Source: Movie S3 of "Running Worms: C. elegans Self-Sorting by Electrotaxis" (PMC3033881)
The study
The authors place C. elegans on a flat agar gel in a DNA-electrophoresis box, apply an electric field along it, film the worms from above with a camera and ring light, and measure how they crawl.

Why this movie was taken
It is part of the basic description of single-worm behaviour in a field. One worm is filmed while the field is suddenly changed; the title card says "sudden decrease", while the caption title says "sudden reversal" and its text mentions both. Strain, age, voltage, field direction and moment of change are not given for this movie; wild-type adults are likely. The worm is bright on a dark background. There is no fluorescent marker: red, green or blue was added afterwards to mark phases of the recording, and the colour key is not given. Grey traces in the frames may be superimposed earlier images; this is not stated. Successive pictures are 10 s apart; no clock is known. No scale bar is mentioned; the worm is about 1 mm long.

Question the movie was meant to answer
Does a sudden change in the electric field alter the worm's crawling, and if so how?

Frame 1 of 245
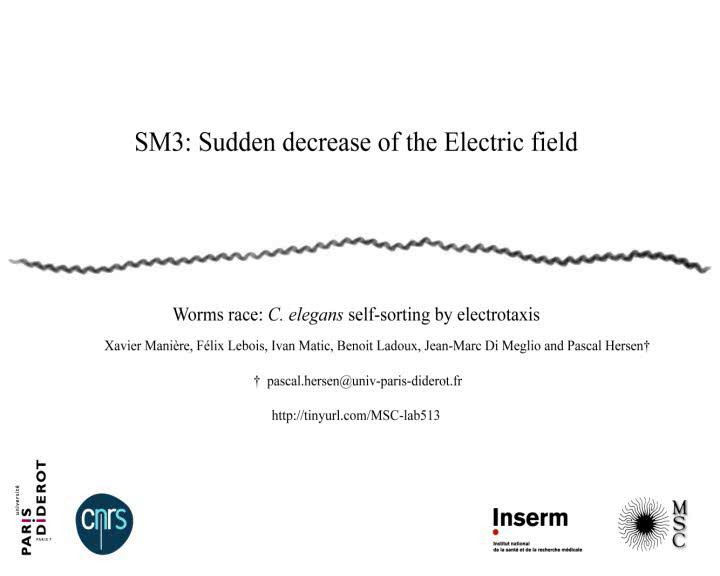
A crawling C. elegans is a muscular tube steered from its head. Motor neurons along the nerve cords contract dorsal and ventral body-wall muscle in alternation, while stretch feedback from each bent segment helps pass the bend tailward. Pushing against the agar groove, the worm turns this wave into forward movement, usually lying on its side. Premotor interneurons choose the gait: AVB favours forward crawling, AVA favours reversal, and head and neck circuits bias turns.

Other work shows that worms in a field crawl toward the negative pole, often at an angle that widens as the field strengthens. Which amphid neurons matter depends on the task: killing ASJ or ASH badly impairs tracking of a rotating field, but hardly affects crawling in a fixed one, where the paired AWC neurons are implicated. After a field reversal, worms normally back up and redirect, and worms without ASH are slow to redirect (PMC4801214). A sudden field change therefore asks whether heading, speed or gait is adjusted, and whether the worm reverses or turns sharply first. An abrupt change could also act directly on nerve or muscle, so a brief pause or contraction would not by itself prove sensory navigation.

No worm is being recorded yet: this is the title card. Its long, gently wandering undulating trace, probably superimposed images of one worm, illustrates sustained directed crawling with many small body waves, but gives no baseline speed, polarity or response for this animal.

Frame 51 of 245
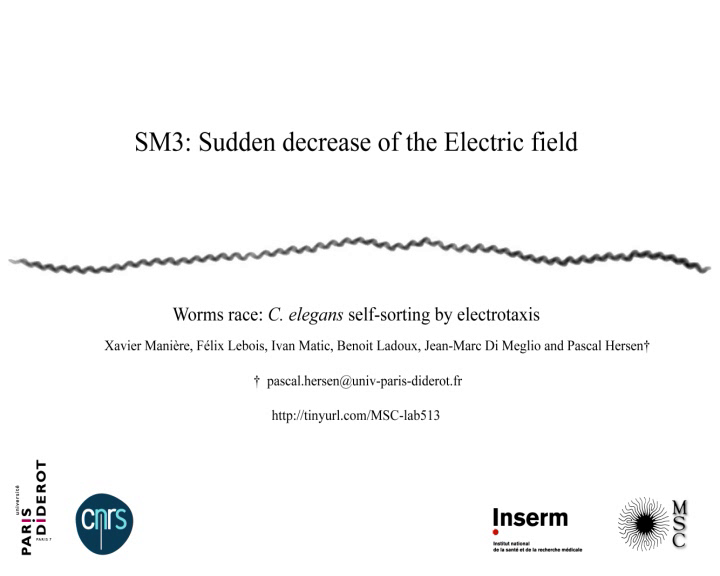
The worm's behaviour is still unobserved: the title card is held unchanged through frame 51, so these frames represent no crawling time and the unchanging trace must not be read as a worm that has paused. The experiment's baseline, its response and the moment of the field change all remain to be seen, and the 10 s spacing cannot be applied to this stretch.

When recording starts, the worm's own path before the change will have to serve as its control. If the amphid neurons are setting heading by field strength, a weaker field should probably let the worm turn to a narrower angle to the field while its body wave continues, whereas a reversed field should make it turn around. At 10 s per picture, a new heading would be readable, but a brief AVA-driven reversal or a sharp turn could fall between pictures.

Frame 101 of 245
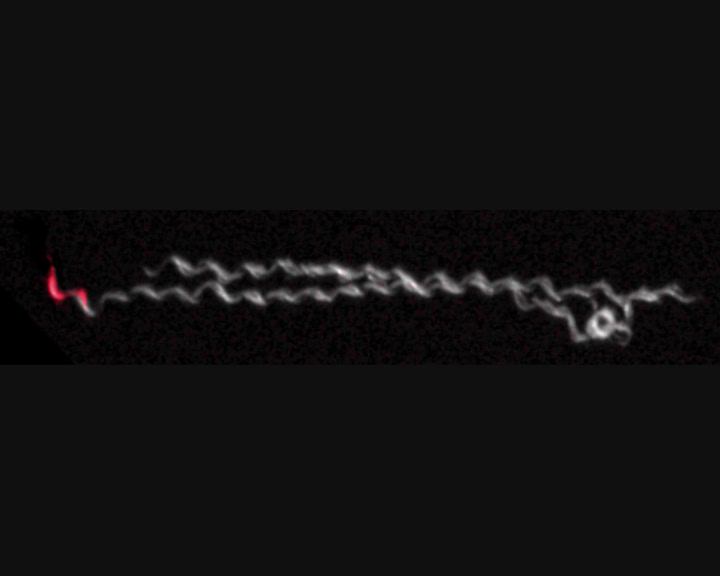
The worm is now on the agar, bent at the end of a long undulating trace. If the grey is one worm's superimposed images, its motor circuit sustained the dorsal-ventral wave over many body lengths along two roughly parallel tracks, with similar bends on both. The tracks join at a tangle where the body curled into a ring about one body length around, so the worm probably turned there and crawled back.

That shape resembles an omega turn, in which head and neck muscles bend the worm deeply to one side; in other work these turns often follow an AVA-driven reversal. Nearly opposite headings fit a reversed field better than a merely weakened one, although a spontaneous turn is possible.

The order of events remains open: the grey may show the whole path, past or future, and the head is not identifiable. Neither speed nor the moment of the field change can yet be read.

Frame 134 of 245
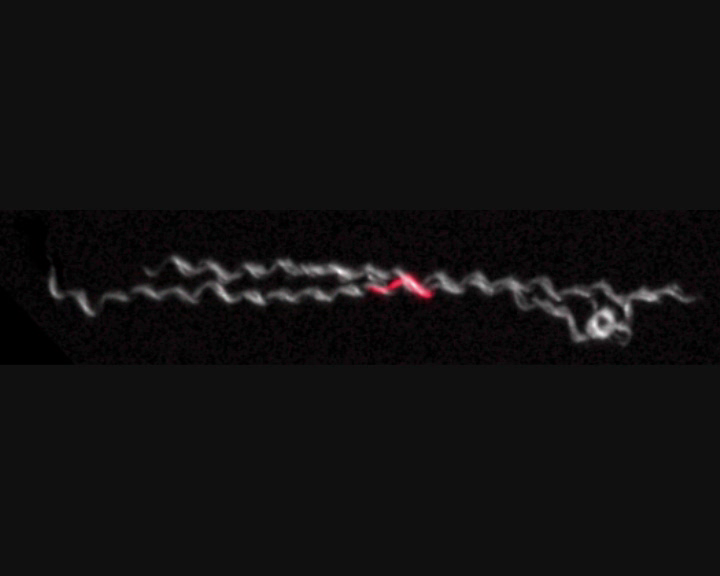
The worm straightens out of a steep bend and then crawls steadily, probably forward, along the lower track. In the first two pictures its body is sharply bent, as if just finishing a turn; after that it keeps shallow alternating bends and covers about four and a half body lengths without a visible stop, reversal or deep turn. A run this long and straight suggests that AVB-driven forward crawling dominates, since AVA-driven reversals are usually much shorter. The leading end is on average the heavier one, as in the same paper's film of a worm crawling in a field, which also suggests that the head leads. Small steering corrections hold the heading nearly constant. That is consistent with sensory guidance by the field, but without the polarity it does not prove it.

The phase mark has not changed, so this run is probably the baseline before the field change. The worm is entering grey that was already drawn, so the trace includes its future positions. The tangle therefore lies ahead of this run, and the upper track is probably the return.

Each picture is held for two or three frames, and the worm advances about a third of a body length per picture. At 10 s per picture that is only about 35 µm/s for a 1 mm worm, whereas this group's crawling worms averaged 110 ± 50 µm/s (cited in PMC7465510). The true interval may be nearer 3 s.

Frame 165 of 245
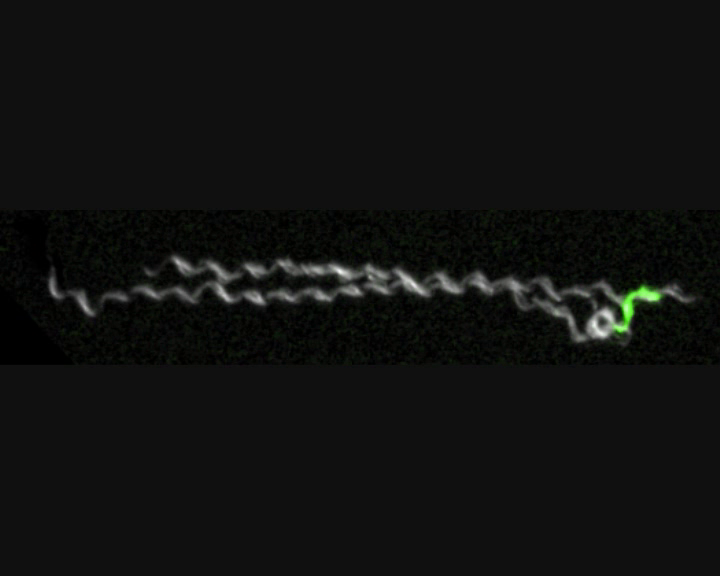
The worm has broken off its forward run and is probably backing up, a switch from AVB-driven to AVA-driven crawling. Through frame 163 its body wave carried it about three and a half body lengths further, past the tangle along the upper branch, on an almost unchanged heading. In the next picture, at frame 164, the phase mark has changed, the body has drawn back about half a length and the rear bends steeply toward the ring.

Backing up explains this best. The trace shows no turning loop at the far end, and a hairpin forward turn would have needed about one and a half body lengths of travel in a single picture, some four times the worm's pace. A tail leading the way could also leave the old groove. The head is not resolved in this picture, so a tight turn cannot be fully excluded.

The mark and the backward move first appear in the same picture, so their order cannot be read. If the mark denotes the changed field, the response is prompt. In other work a field reversal makes worms back up and then redirect, and loss of ASH delays the redirection rather than abolishing the backing (PMC4801214). If the mark instead labels behaviour, the shared timing says nothing about cause. A spontaneous reversal or direct electrical effect also remains possible, and backing alone does not show whether the field weakened or flipped.

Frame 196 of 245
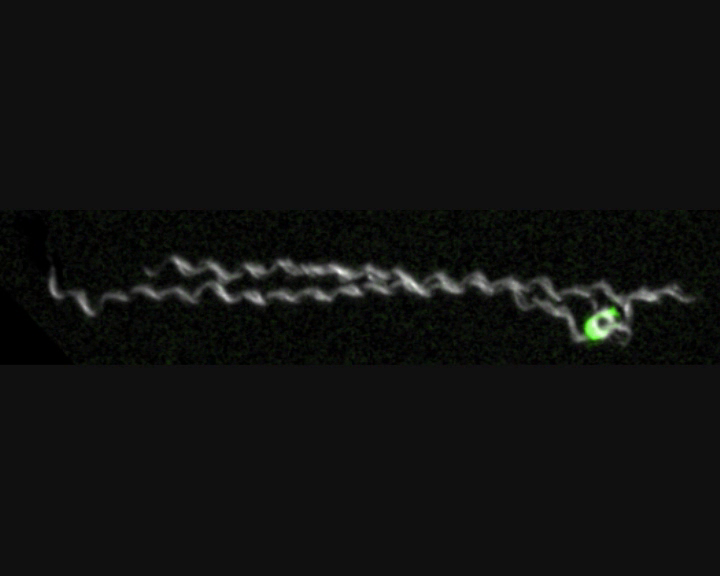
The worm backs into a coil and stays there, with its muscles holding or repeatedly producing a deep bend to one side. Between frames 164 and 166 the former leading end withdraws down the steep bend while the other end curls onto the ring, so the backward move totals about one body length and the ring is probably entered tail first. From frame 169 through 196 the worm makes no net progress under the same phase mark. One end protrudes at different places as the ring closes and opens, so the worm is not simply paralysed, and it may be circling in its own groove.

A single omega turn usually takes seconds. Here coiled poses fill twelve successive pictures: two minutes at the stated 10 s, or about half a minute if the worm crawls at a usual speed. A single omega reading therefore looks too simple.

Weakening the field may have removed the cue that kept crawling straight: in other work most worms make sharp turns without a field, but few do at 3 V/cm (PMC4801214). A conflicting cue after field reversal, or direct electrical contraction, could also hold it here; repositioning argues against a purely rigid contraction. No new heading has yet been chosen.

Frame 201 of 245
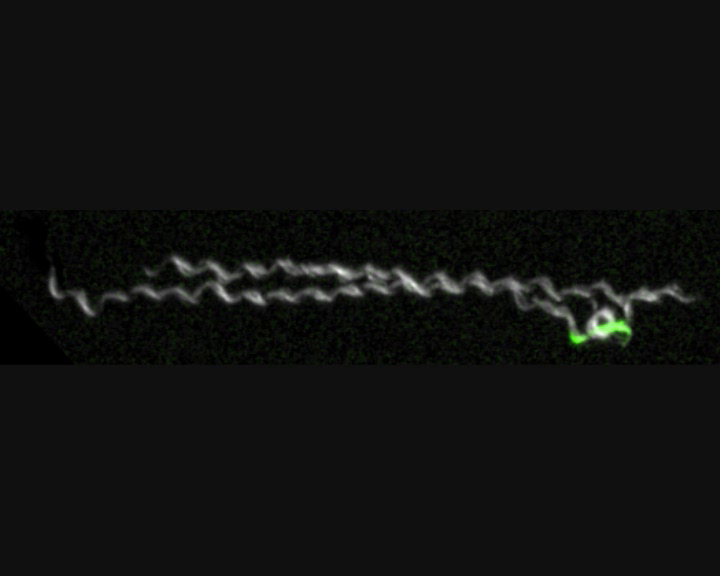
The worm is releasing its coil and probably resuming forward crawling, as its muscles go from one sustained deep bend back to bends on alternating sides. By frame 199 the body has slid partly out of the ring and hooked on its far side. By frame 201 it lies stretched across the ring's lower edge, one end already at the corner where the lower branch begins and the other still curved behind it. If the leading end is the head, AVB-driven crawling is regaining control as the deep turning bias in head and neck muscles relaxes, and the worm is starting back roughly the way it came.

The phase mark has not changed, so no newly marked field step triggered this exit. The circuits may have adapted to the changed field or, after repeated turns, reached an acceptable heading. Recovery under the same mark also weakens the idea of lasting direct electrical contraction. This first extension does not yet establish a run, nor does it separate a weakened field from a reversed one.

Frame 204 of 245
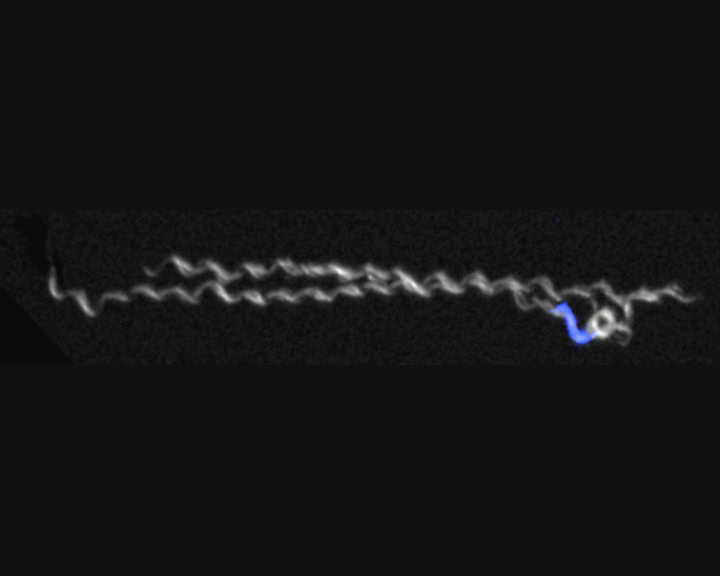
The worm has left the ring and is crawling away, most likely forward, so the exit begun in the last note is becoming a run. Both ends have moved about half a body length along the lower branch, and the body now holds two opposite bends. The motor circuit is again passing alternating dorsal and ventral contractions along the body, as expected if AVB-driven crawling has replaced the sustained one-sided bend. This single step is at least as long as a typical one on the outward run, so muscle output seems to recover quickly.

The phase mark changed again, but only after the worm had begun uncoiling. If it denotes a field step, that step probably did not start the exit. The marks may instead label behaviour: run, turning, new run. On that reading neither mark change times the field change, and the earlier backing cannot be called a timed response to it.

The steep bend at the corner means the final heading is not yet settled.

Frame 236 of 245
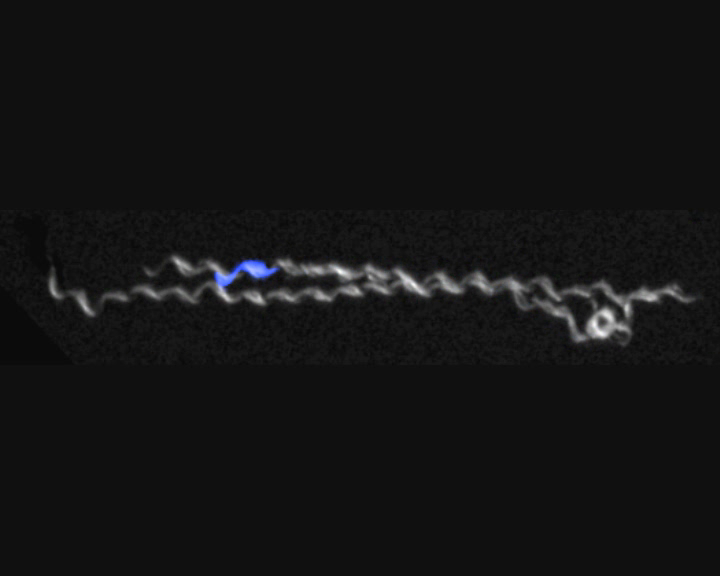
The worm is now on a sustained run, nearly opposite to its outward heading. It covers about four and a half body lengths in 32 frames with no visible stop, backing up or deep turn. The leading end is on average again the heavier one, as on the outward run, so the head very probably leads and the animal has turned around instead of backing along its path. AVB-driven crawling dominates again.

Its average pace matches the outward run but is uneven: about a third faster at frames 209–219, about a third slower at 224–231, then recovered. The bends during the slow stretch are no shallower than on much of the outward run at full pace, so weaker bending does not readily explain it. The coiling left no lasting deficit in muscle or the wave-generating circuit.

The return merges with the outward path for a stretch, then separates onto the upper track, as predicted. Since the worm leaves its old groove yet stays almost parallel, groove-following alone cannot explain its heading; sensory neurons reading the field axis probably keep correcting it.

A near-complete about-face favours a reversed field over a merely weakened one. A weakened field could account for the coiling, but not readily for this heading, although without the polarity a self-chosen turn remains possible.

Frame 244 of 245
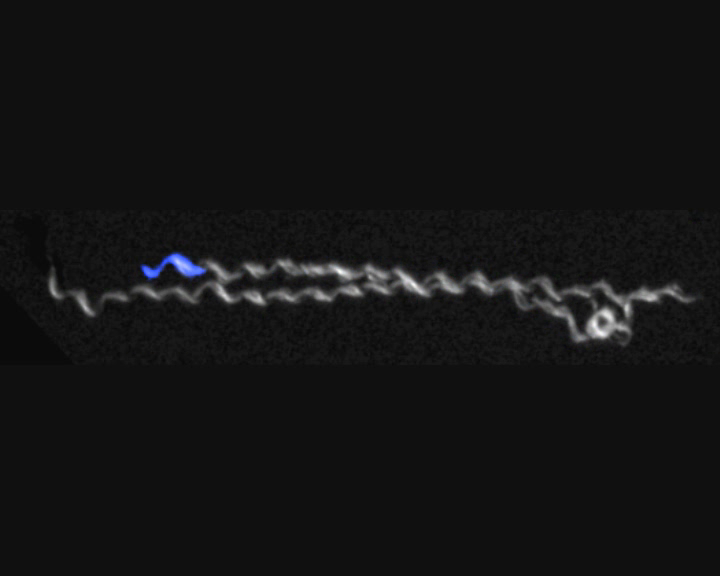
The worm keeps crawling forward on its reversed heading to the end of the recording, advancing just over one body length in eight frames, close to its earlier average pace. A bend appears at the leading end by frame 241 and lies farther back along the body at frame 244, while staying almost fixed on the agar. Head motor circuits therefore still start bends that pass tailward as the body slides through them, with little slip.

At frame 236 the leading end dipped close to the old outward track, but the next bend carried it away. This again suggests that active steering, probably through amphid neurons, outweighs groove-following.

The worm now fills the last of the grey, so the trace ends with the recording. Overall, a long run, a backward move with prolonged coiling, and a lasting opposite run best fit reorientation to a reversed field. One worm without known polarity or step time cannot establish cause.

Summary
The worm crawls by passing alternating dorsal and ventral muscle contractions along its body, while head and neck circuits steer. The title card fills frames 1–100. From frame 101 to 163, the worm made a nearly straight run of about eight body lengths. At frames 164–166 it probably backed up by about one body length into a ring, fitting a switch from AVB-driven to AVA-driven crawling. From frame 169 to 196 it stayed coiled but kept changing pose, then uncoiled by frames 199–201. It crawled back on a nearly opposite heading through frame 244, at a similar average pace. The leading end is on average the heavier one on both runs, so the head probably led each time and the animal truly turned around.

Each picture is held for two or three frames, so the run, the backing and coiling, and the return span about 25, 16 and 17 pictures. At 10 s per picture these last about 4, 2.5 and 3 minutes, but that gives only about 35 µm/s for a 1 mm worm. This group's crawling speed was 110 ± 50 µm/s (cited in PMC7465510), so the real interval may be nearer 3 s and the coil about half a minute.

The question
The movie answers partly. The worm's crawling changed greatly: a straight run (frames 101–163) gave way to probable backing (164–166), prolonged coiling (169–196) and a lasting run (204–244), eventually within about 10° of exactly opposite. Heading changed, whereas average pace and body wave recovered. This sequence best fits reorientation after the field was reversed; in other work a field reversal makes worms back up and redirect (PMC4801214). In the paper's Movie S2, a worm that turned during crawling in a field resumed its original heading, unlike this one. A decrease could explain the coiling, since sharp turns are common without a field and rare at 3 V/cm (PMC4801214), but would not by itself call for an about-face.

The cause is not established. The mark changed in the same picture as the probable backing, but changed again only after uncoiling had begun, so marks may denote behaviour instead of field. Polarity, step time and an unstimulated control for this worm are missing, and this is one animal. A spontaneous turn remains possible.

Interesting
From backing to exit, the worm spent about as long as it needs to crawl five body lengths; in Movie S2 a reorientation took roughly half as long on that scale. Its head circuits may have kept turning to one side while the field cue was weak or conflicting, or current may have biased neck muscle directly. The coil is clear; its cause is not. Faster filming with the head identified, comparing weakened, reversed and unchanged fields in wild type and animals lacking ASH or ASJ, would help. Loss of ASH is already reported to delay redirection after field reversal (PMC4801214).

The return run left the outward groove yet stayed nearly parallel. The worm may hold a preferred angle to the field that flips with polarity. I am moderately confident that groove-following is insufficient. Reversing the field on fresh agar, or switching it off mid-return, would test this.

On the return, the worm ran about a third faster than its average at frames 209–219, about a third slower at 224–231, then recovered. The slow bends were no shallower than many on the outward run, so weaker bending is not an obvious cause; a slower wave rhythm, poorer grip or uneven picture timing could explain it. My confidence is low. Timestamped filming with calcium imaging of body-wall muscle, on gels of different stiffness, could separate these.

